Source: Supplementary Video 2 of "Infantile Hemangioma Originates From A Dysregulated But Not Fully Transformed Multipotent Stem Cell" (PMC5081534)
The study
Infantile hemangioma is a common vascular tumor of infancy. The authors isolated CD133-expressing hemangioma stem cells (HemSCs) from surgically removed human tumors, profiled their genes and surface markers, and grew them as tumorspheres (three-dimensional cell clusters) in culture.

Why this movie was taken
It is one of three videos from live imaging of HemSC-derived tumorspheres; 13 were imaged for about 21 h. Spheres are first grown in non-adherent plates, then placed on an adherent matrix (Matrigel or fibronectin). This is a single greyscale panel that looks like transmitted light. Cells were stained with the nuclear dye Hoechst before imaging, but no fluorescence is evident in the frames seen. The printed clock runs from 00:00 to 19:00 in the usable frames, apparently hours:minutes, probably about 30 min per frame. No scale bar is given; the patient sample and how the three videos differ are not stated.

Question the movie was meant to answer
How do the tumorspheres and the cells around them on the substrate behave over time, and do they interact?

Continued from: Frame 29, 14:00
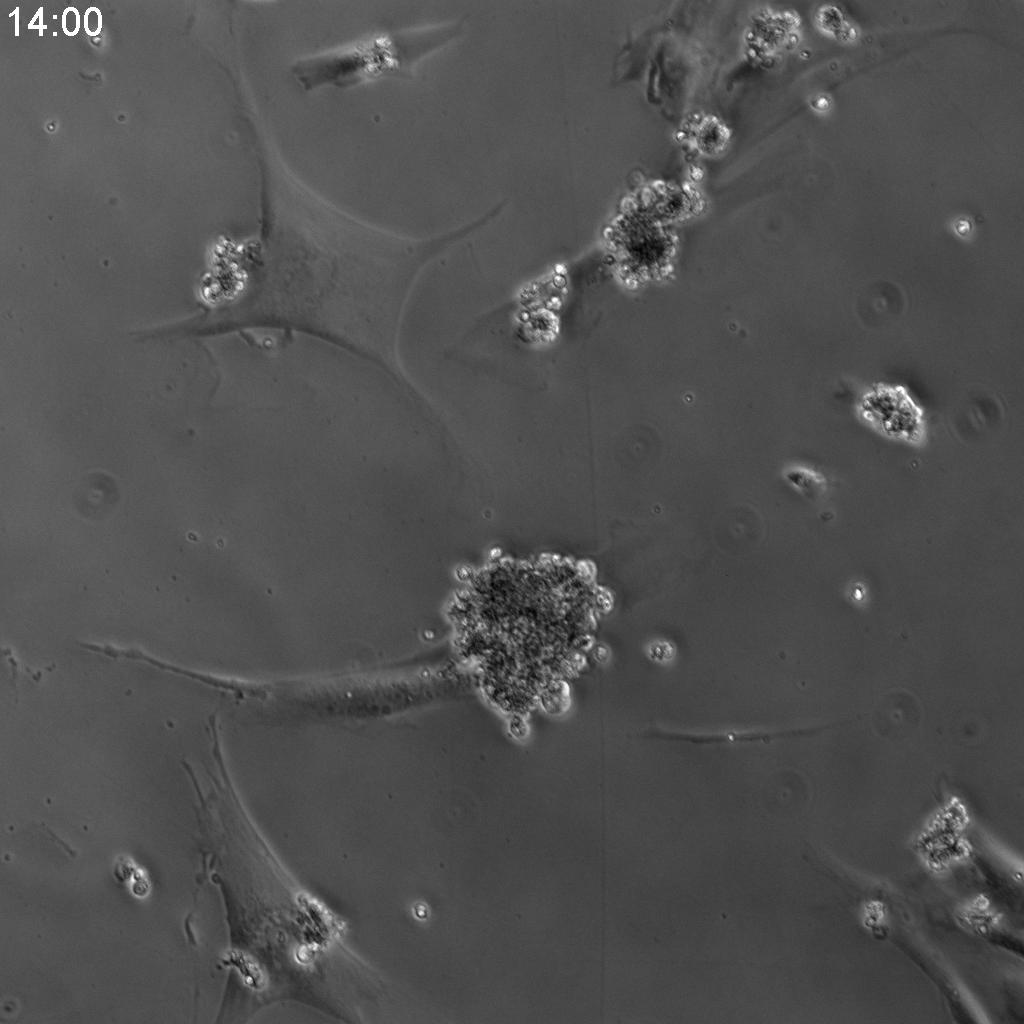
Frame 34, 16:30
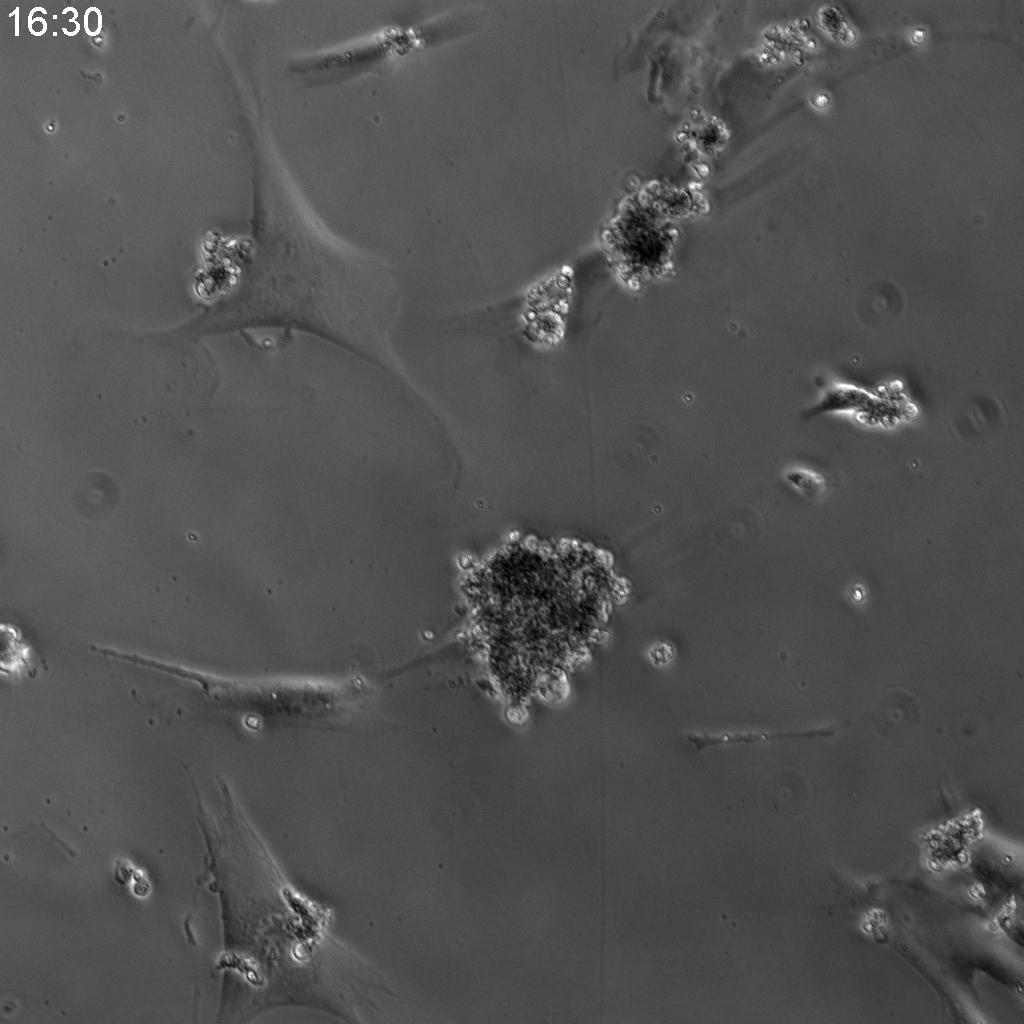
The thick cell that emerged at the central sphere's flank now pulls away from it. Its bulk still borders the sphere at 15:00; then its inner end draws outward while its outer tip holds, so that by 16:30 it stops short of the mass. Contraction toward the outer anchorage would explain this. Its retreat uncovers a tapered process rooted at the sphere's flank, in the place where one has been visible since 04:30, so this process probably belongs to the sphere or to another cell beneath it, even though the two tips nearly meet.

The sphere has meanwhile shifted away, mostly before 15:00, without dispersing. The streaked fan on its leading side, clearer again from about 15:30, probably belongs to a spread cell, supporting hidden traction, though outgrowth is possible. Its interior continues to darken.

The right-hand clump extends a thick, polarised process from 14:30 that lengthens to 16:30. Its rounded units trail behind, so a cell could be leaving or towing them. The rod-like cell on the sphere's other side reaches toward it, then abruptly withdraws after 16:00, another brief probe. The upper bridge persists without clear fusion.

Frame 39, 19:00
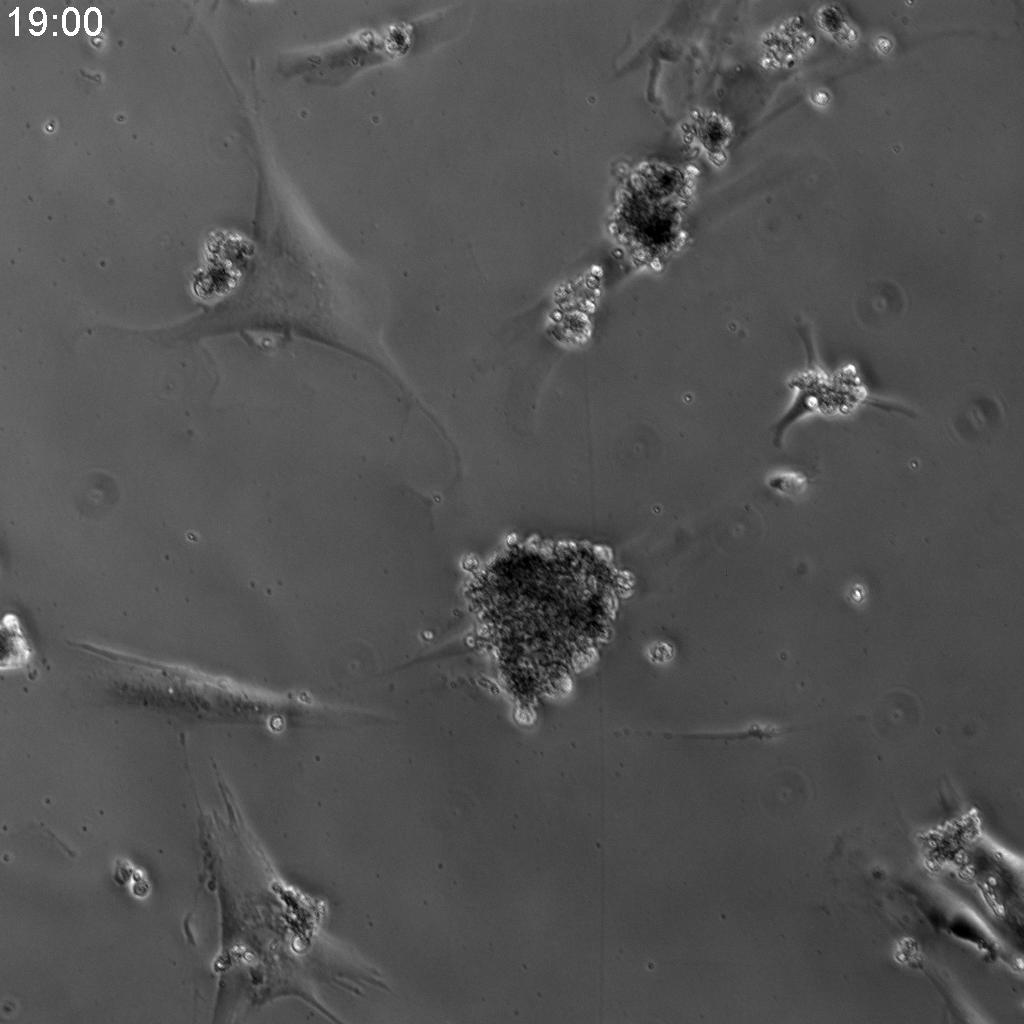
The right-hand clump now behaves as a motile cell group: its leading process forks by 17:00, a rear process emerges by 17:30, and three arms reach out by 19:00. The rounded units ride up over the advancing base instead of being left behind, favouring cells carrying them over a cell departing. Competing protrusions probably pull in several directions, yet the group still moves inward.

The thick cell that left the central sphere's flank slides outward by a further half sphere-width, and its inner end now tapers separately from the process that remains on the flank. It has therefore left the area it emerged from, whether it came from inside the sphere or only from beneath it.

The large spread cell at upper left sends a process toward the sphere's upper margin; the tip catches a small particle and drags it sideways, a visible sign of pulling, but it stops short of contact.

The upper cluster absorbs its side lobe into a compact mass by about 18:00, supporting local coalescence, but its neighbours stay distinct. A cell beneath the lower neighbour replaces its outward process with one turned downward.

The central sphere barely moves, keeps darkening inside and stays cohesive. Most contacts around it look dynamic and reversible, while flattened cytoplasm persists at its flank and shoulder.

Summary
CD133-selected HemSC cultures show two states here: rounded cells bound together in tumorspheres, and flattened, mesenchymal-looking cells on the matrix. Cohesion within the sphere probably competes with actomyosin traction transmitted through substrate adhesions. Many substrate cells contract from 00:00 to 02:00, while the central sphere's lower tip swings toward the long left cell, then back toward the spindle cell by 04:00. The two meet at about 05:00, and the spindle's thick body disappears at the tip by about 08:00. Flattened cytoplasm borders the sphere's flank from 04:30 and its upper shoulder from 06:00, and persists in part to 19:00. From 09:00 to 11:30 the sphere draws back up and rounds without shrinking. A thick cell appears at its flank from about 11:00, just before the long left cell breaks away at 11:30 to 12:00; that thick cell moves off and is clear of the sphere by 19:00, while the sphere shifts to the opposite side. Elsewhere, the upper cluster absorbs a side lobe by about 18:00, and the right-hand clump extends three arms by 19:00. The central sphere never disperses.

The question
The movie answers the question partly. The central sphere stays cohesive while it shifts and changes outline, and the surrounding cells remain motile, approaching it and withdrawing (03:00, 09:00, 16:30, 19:00). Mechanical interaction is likely: the sphere's tip moves toward neighbouring cells, the spindle closes on it between 04:00 and 08:00, and the sphere moves away as a cell emerges from its flank after 11:30. The right-hand clump moving with its protrusions suggests that crawling cells can carry rounded ones; in Video 1 of the same set, a clump on a spread cell reaches a larger sphere at about 17:30 and stays there to 19:00, so some contacts last. The single focal view cannot separate attachment from overlap, show whether the spindle joined the sphere or slipped beneath it, or tell whether the emerging cell is a sphere cell or one that passed underneath. Chemical signalling, cell identity and generality across spheres cannot be judged here.

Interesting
First, the central sphere and upper cluster darken internally from about 11:00 to 19:00, while the central sphere's outline keeps its size. Several smaller clumps darken too, as do clusters in Video 3, and the large sphere in Video 1 is dark from the start. This could mean thickening, tighter packing or dying cores, perhaps with a common cause in the culture. Steady contrast of a stationary particle makes a focus change unlikely as the main cause. Confocal stacks with the Hoechst signal and a caspase or viability dye could distinguish the rest.

Second, several spread cells carry clumps of rounded units, most strikingly the three-armed group at 19:00. They may transport living cells to seed or enlarge clusters, or merely carry dead remnants. I am fairly confident of the co-movement, but not of its purpose. Mosaic membrane labels and a viability dye, followed over longer imaging, would test this.

Third, one cell disappears at the sphere's lower tip by about 08:00 and another emerges at its flank from about 11:00, while the sphere reverses and then moves toward the cytoplasm at its shoulder. They might be the same cell passing beneath, and hidden cells may hold the sphere in a tug-of-war. I am moderately sure force is involved, much less sure of the identity. Labelling single cells, traction-force microscopy, laser cutting of processes and myosin II inhibition could test it.

